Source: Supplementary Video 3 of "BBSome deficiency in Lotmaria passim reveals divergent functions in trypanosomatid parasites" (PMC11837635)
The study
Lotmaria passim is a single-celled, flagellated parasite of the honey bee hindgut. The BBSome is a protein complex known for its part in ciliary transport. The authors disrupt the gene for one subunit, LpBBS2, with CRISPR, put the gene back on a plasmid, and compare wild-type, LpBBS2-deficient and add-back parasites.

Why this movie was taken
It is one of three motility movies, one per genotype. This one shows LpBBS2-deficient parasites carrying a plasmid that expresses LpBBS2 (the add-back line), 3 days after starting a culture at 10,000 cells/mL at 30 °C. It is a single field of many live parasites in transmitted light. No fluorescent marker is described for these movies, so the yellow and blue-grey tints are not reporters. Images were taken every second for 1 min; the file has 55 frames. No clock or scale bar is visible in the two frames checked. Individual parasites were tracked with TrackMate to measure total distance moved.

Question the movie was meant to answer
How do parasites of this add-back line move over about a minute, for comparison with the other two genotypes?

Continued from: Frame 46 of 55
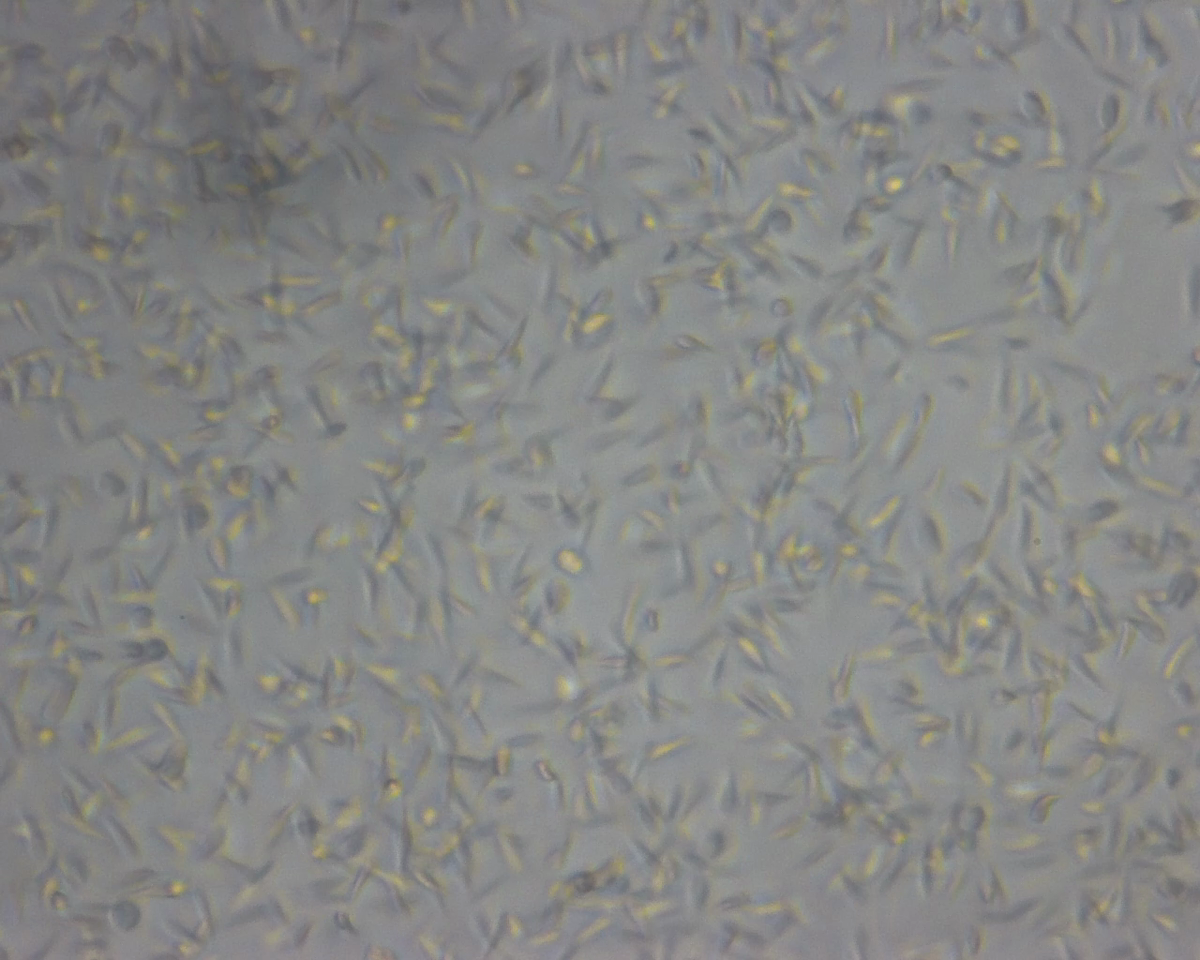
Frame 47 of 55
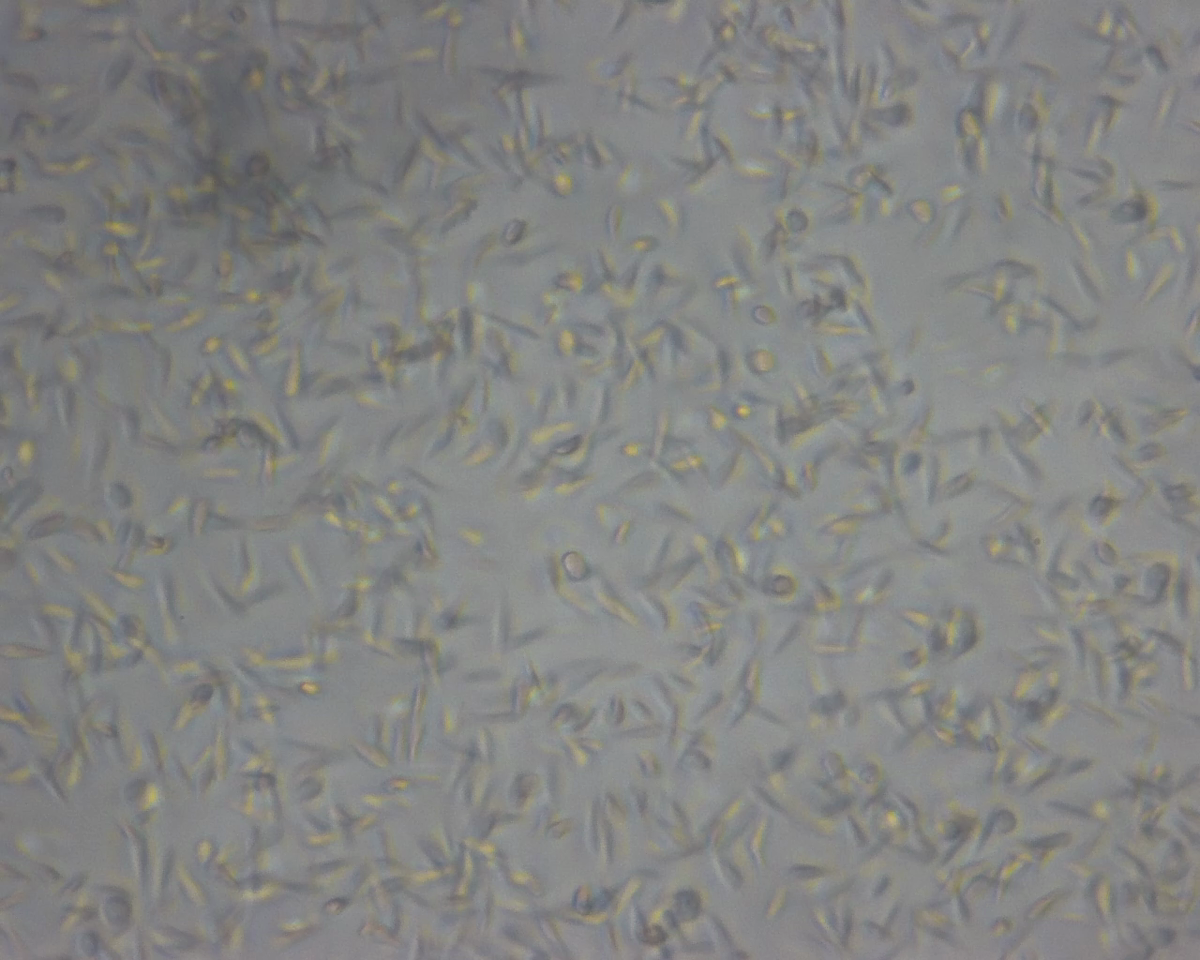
The add-back parasites keep swimming without visible slowing: almost every spindle has a new place and heading after one second, and the cells to the right have thinned into separate clumps with clear spaces between them.

The slow minority again behaves differently. A refractile cell near the middle, probably the one followed earlier, barely moves while its bright centre gives way to a ring-like outline. This fits a small tilt or change in depth better than a sudden change of form. Two round cells to the upper right, if matched correctly, each shift less than half a spindle's length in roughly opposite directions, so local stirring or weak beating again fits better than shared drift.

The likely rosette cannot be identified securely. A bright-centred knot lower right may have become the compact oval clump now nearby, its members drawing together or tilting, but swimmers replacing one another would look the same.

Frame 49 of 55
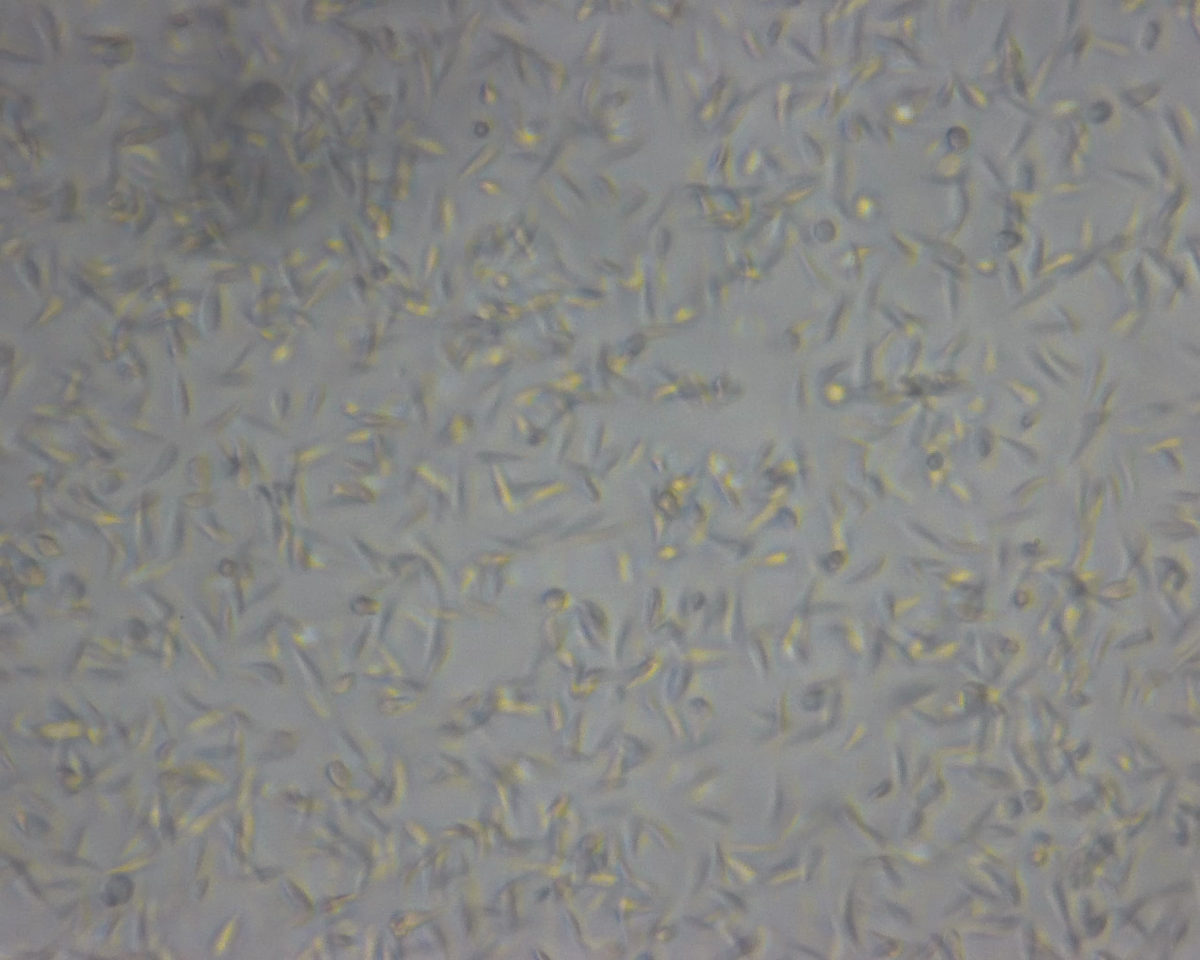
The add-back parasites keep swimming without visible slowing, and the slow bodies that can be followed move in mismatched steps. The refractile cell near the middle, almost still before, travels about a spindle's length in the first second, then less than half that in the next. A large round cell near the lower left shifts about half a spindle's length, partly the opposite way, and then stalls. These short, unmatched moves again favour pushes or stirring by swimmers, or brief weak beats, over shared drift.

A dark, broad body right of the middle gathers within one second at a site where only a slender spindle had been, so it was assembled by arriving cells or rose into focus. It looks two-lobed at first, and a second later ring-like with a curved neighbour. It could be an attached pair, a late dividing cell or a rounded cell overlapped by a spindle; no separation is seen.

Free spindles change places every second, and the likely rosette cannot be identified securely.

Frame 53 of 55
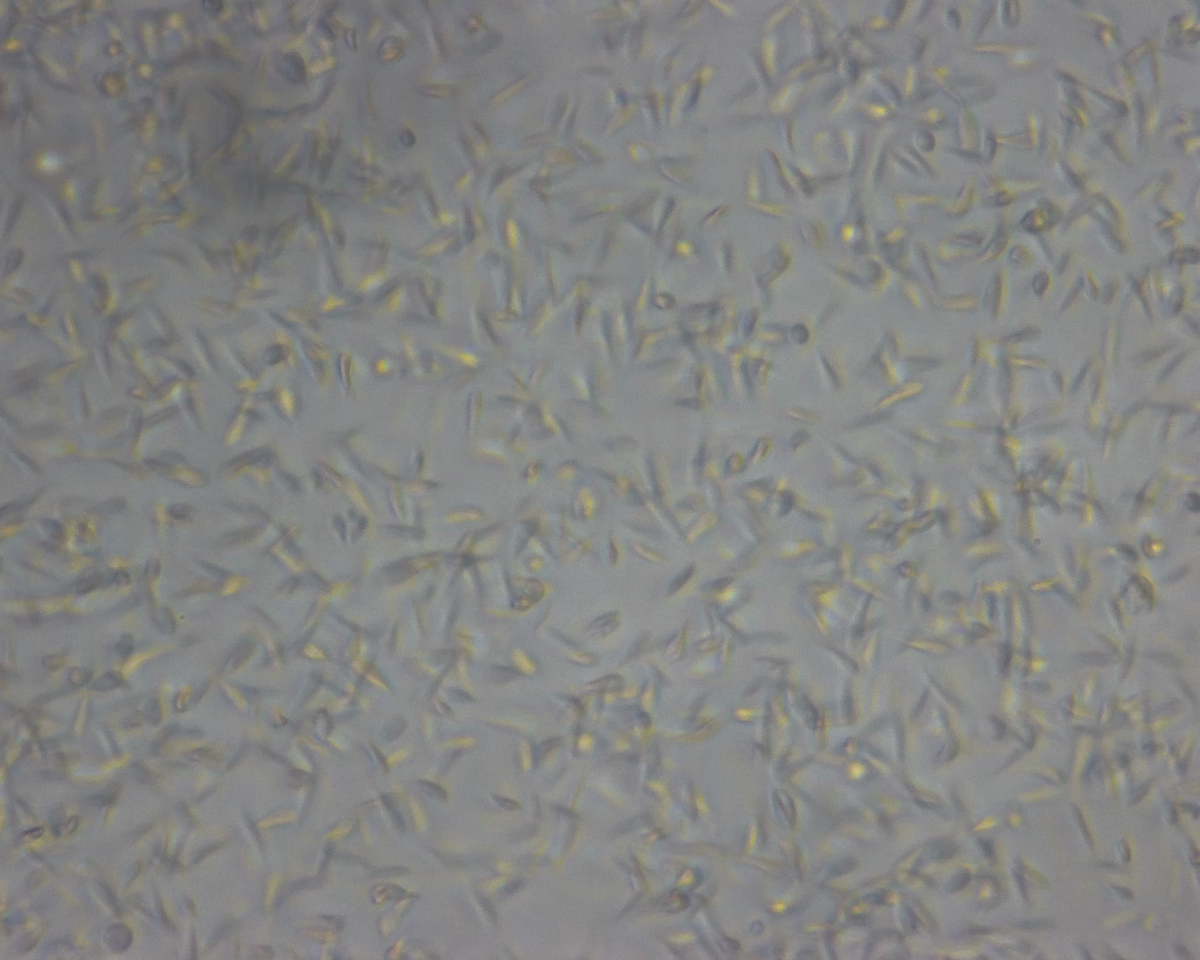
The add-back parasites are still swimming without visible slowing near the movie's end: free spindles take new places and headings every second, and a ring-like gathering at lower right is present for one image only. The motile majority has therefore kept up its activity throughout, although this movie alone cannot tell whether plasmid LpBBS2 restored wild-type speed.

The broad body with the curved neighbour probably stays almost in place for two more seconds, as a dark oval and then a short, parallel-edged shape, before spindles obscure the site. Such changes without travel suggest rolling or tilting, perhaps while held to the glass; no daughters separate, so division remains unsupported.

Elsewhere, a round cell right of the middle, if matched correctly, runs on one nearly straight heading for all four seconds and covers about three spindle lengths, passing from bright-centred to a dark disc as it goes. That is faster and straighter than the usual creep of round cells, so it is probably propelled, by a weakly beating flagellum or a strong local current. The large lower-left cell meanwhile first stalls and ends about a spindle's length away, and the refractile cell near the middle dawdles, which argues against a current shared by all.

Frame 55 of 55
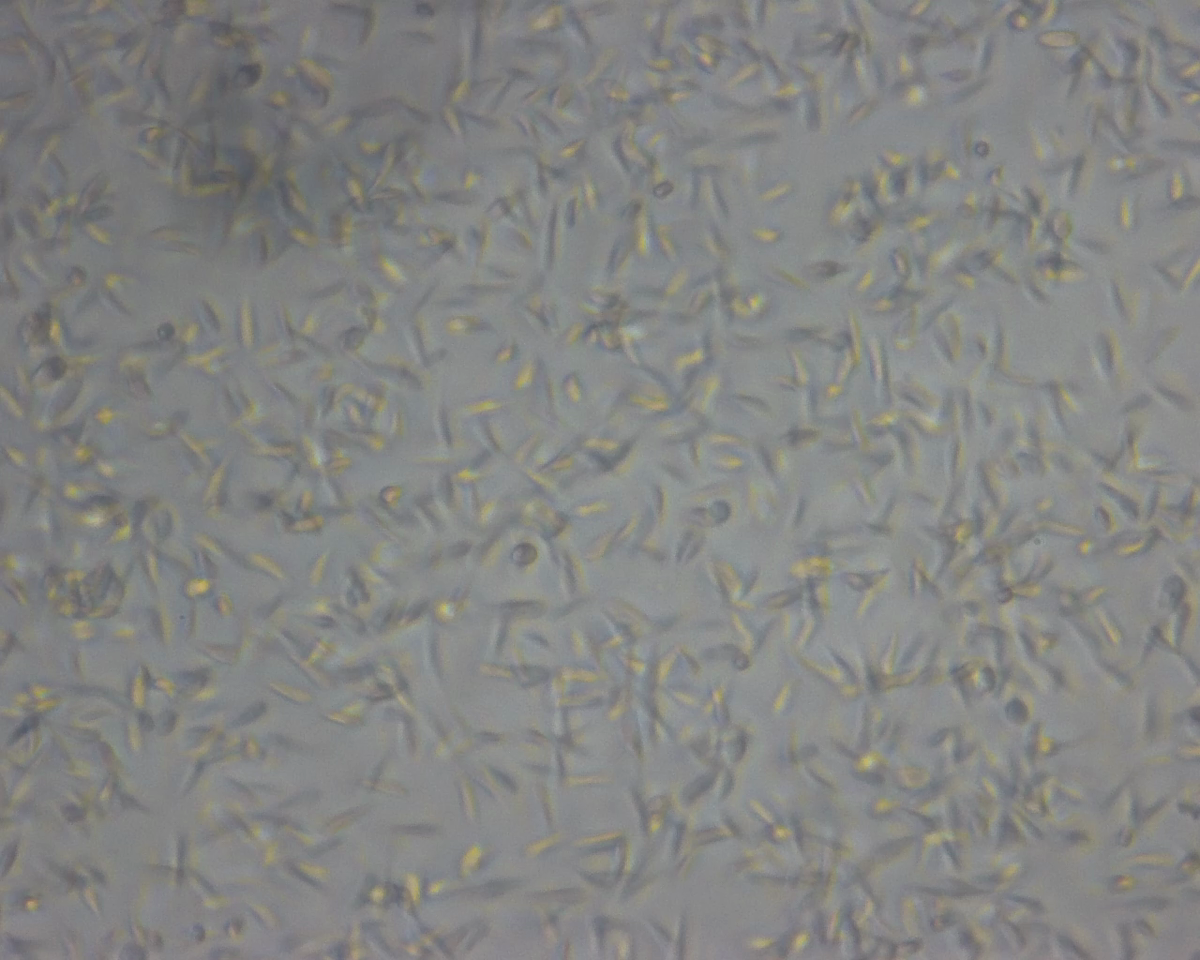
The add-back parasites end the movie still swimming: free spindles again change places and headings at both steps. A densely packed band of cells to the right forms in the first second and loosens in the next, as expected when independently propelled cells cross rather than adhere.

Two round cells move very differently. One just left of the middle, probably the refractile cell followed earlier, advances about half a spindle's length in each second on the same heading, and its refractile outline becomes a smooth disc. Another, right of the middle and probably the one that had been running straight, turns and covers more than half a spindle's length in the first second and about a full length in the last, roughly at right angles to the other cell. A turn followed by continued travel fits weak flagellar swimming, though local flow is not excluded; one shared drift does not fit both. Being round therefore need not mean being immotile.

Activity thus lasts the full recording, but whether individual cells sustain it is unknown. Since slow cells are easiest to follow, one-second tracking probably underestimates fast swimmers, and only the other genotypes can show rescue by plasmid LpBBS2.

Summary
*Lotmaria passim* parasites of the add-back line, dense after three days of growth, swam throughout the roughly 54 s recorded. In related trypanosomatids, dynein bends the axoneme of an anterior flagellum, and tip-to-base waves pull the cell forward [PMC7595685]; the BBSome helps control which membrane proteins stay in the flagellum, so it would affect swimming indirectly. No flagella are resolved here, so propulsion is inferred from cell displacement. From 0 s to 54 s, most spindles took new places and headings every second, without a shared direction or visible slowing. Slow rounded cells nearby make bulk flow an unlikely cause. They usually moved less than a spindle's length per second, in mismatched directions, through weak beating, pushes from swimmers or local flow; one near the middle can probably be followed from 37 to 54 s and ended less than two spindle lengths from its start. Most crowds dissolved within a second or two. One star-like group probably persisted from about 32 to 42 s, drifting as a possible rosette, but was lost by about 45 s. No division was seen to completion.

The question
The movie answers the question partly. Add-back parasites move vigorously and independently, with a fast-reshuffling spindle majority and a slow, mostly rounded minority. Frames 1–5 show early motility, and frames 53–55 show the population still active. Frames 11–14 and 21–28 best show the contrast between spindles and round cells. The population kept moving, but individual spindles could rarely be matched after one second, so neither their speeds nor their endurance can be read by eye. Tracking at this interval may favour slow cells or swap identities, probably underestimating fast swimmers.

The two companion movies supply the comparison. In the LpBBS2-deficient movie most isolated bodies are rounded (about 58%, against about 13% here and 14% in wild type), and successive images still partly resemble each other after one second; in the add-back and wild-type movies that resemblance is already gone. The add-back line therefore looks like wild type in shape and in rapid turnover, as expected if plasmid LpBBS2 restores both. This is one field per genotype, and once images no longer resemble each other the measure cannot separate full from partial recovery of speed.

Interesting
First, a star-like crowd near the middle right (frames 33–43) drifted while free spindles turned over around it. It could be a rosette, held by flagella or incomplete division; successive chance crowds are possible. *L. passim* does form rosettes in late stationary culture [PMC10939215], and the wild-type movie contains similar star-like clusters that persist for several seconds, so confidence is moderate. Faster imaging with membrane and flagellar labels would show whether members stay attached.

Second, a slow, rounded minority coexists with swimmers. Its share is about the same in wild type, so it is probably an ordinary feature of the culture rather than a sign of failed rescue, whereas loss of LpBBS2 makes rounded cells the majority. Why cells round is open: stress, division or a change of form could each contribute, and some small rings are probably spindles seen end-on. Viability dye, flagellar and DNA staining, and single-cell LpBBS2 measurement, compared across genotypes, would separate these.

Third, some round cells held one heading for several seconds (frames 24–28, and especially 49–53, about three spindle lengths in four seconds), whereas others jerked, turned back or stalled. Weak beating or local flow could explain the directed runs, and stirring by swimmers the jerks; confidence is low. Tracer beads, diluted cultures and high-speed flagellar imaging would distinguish them.

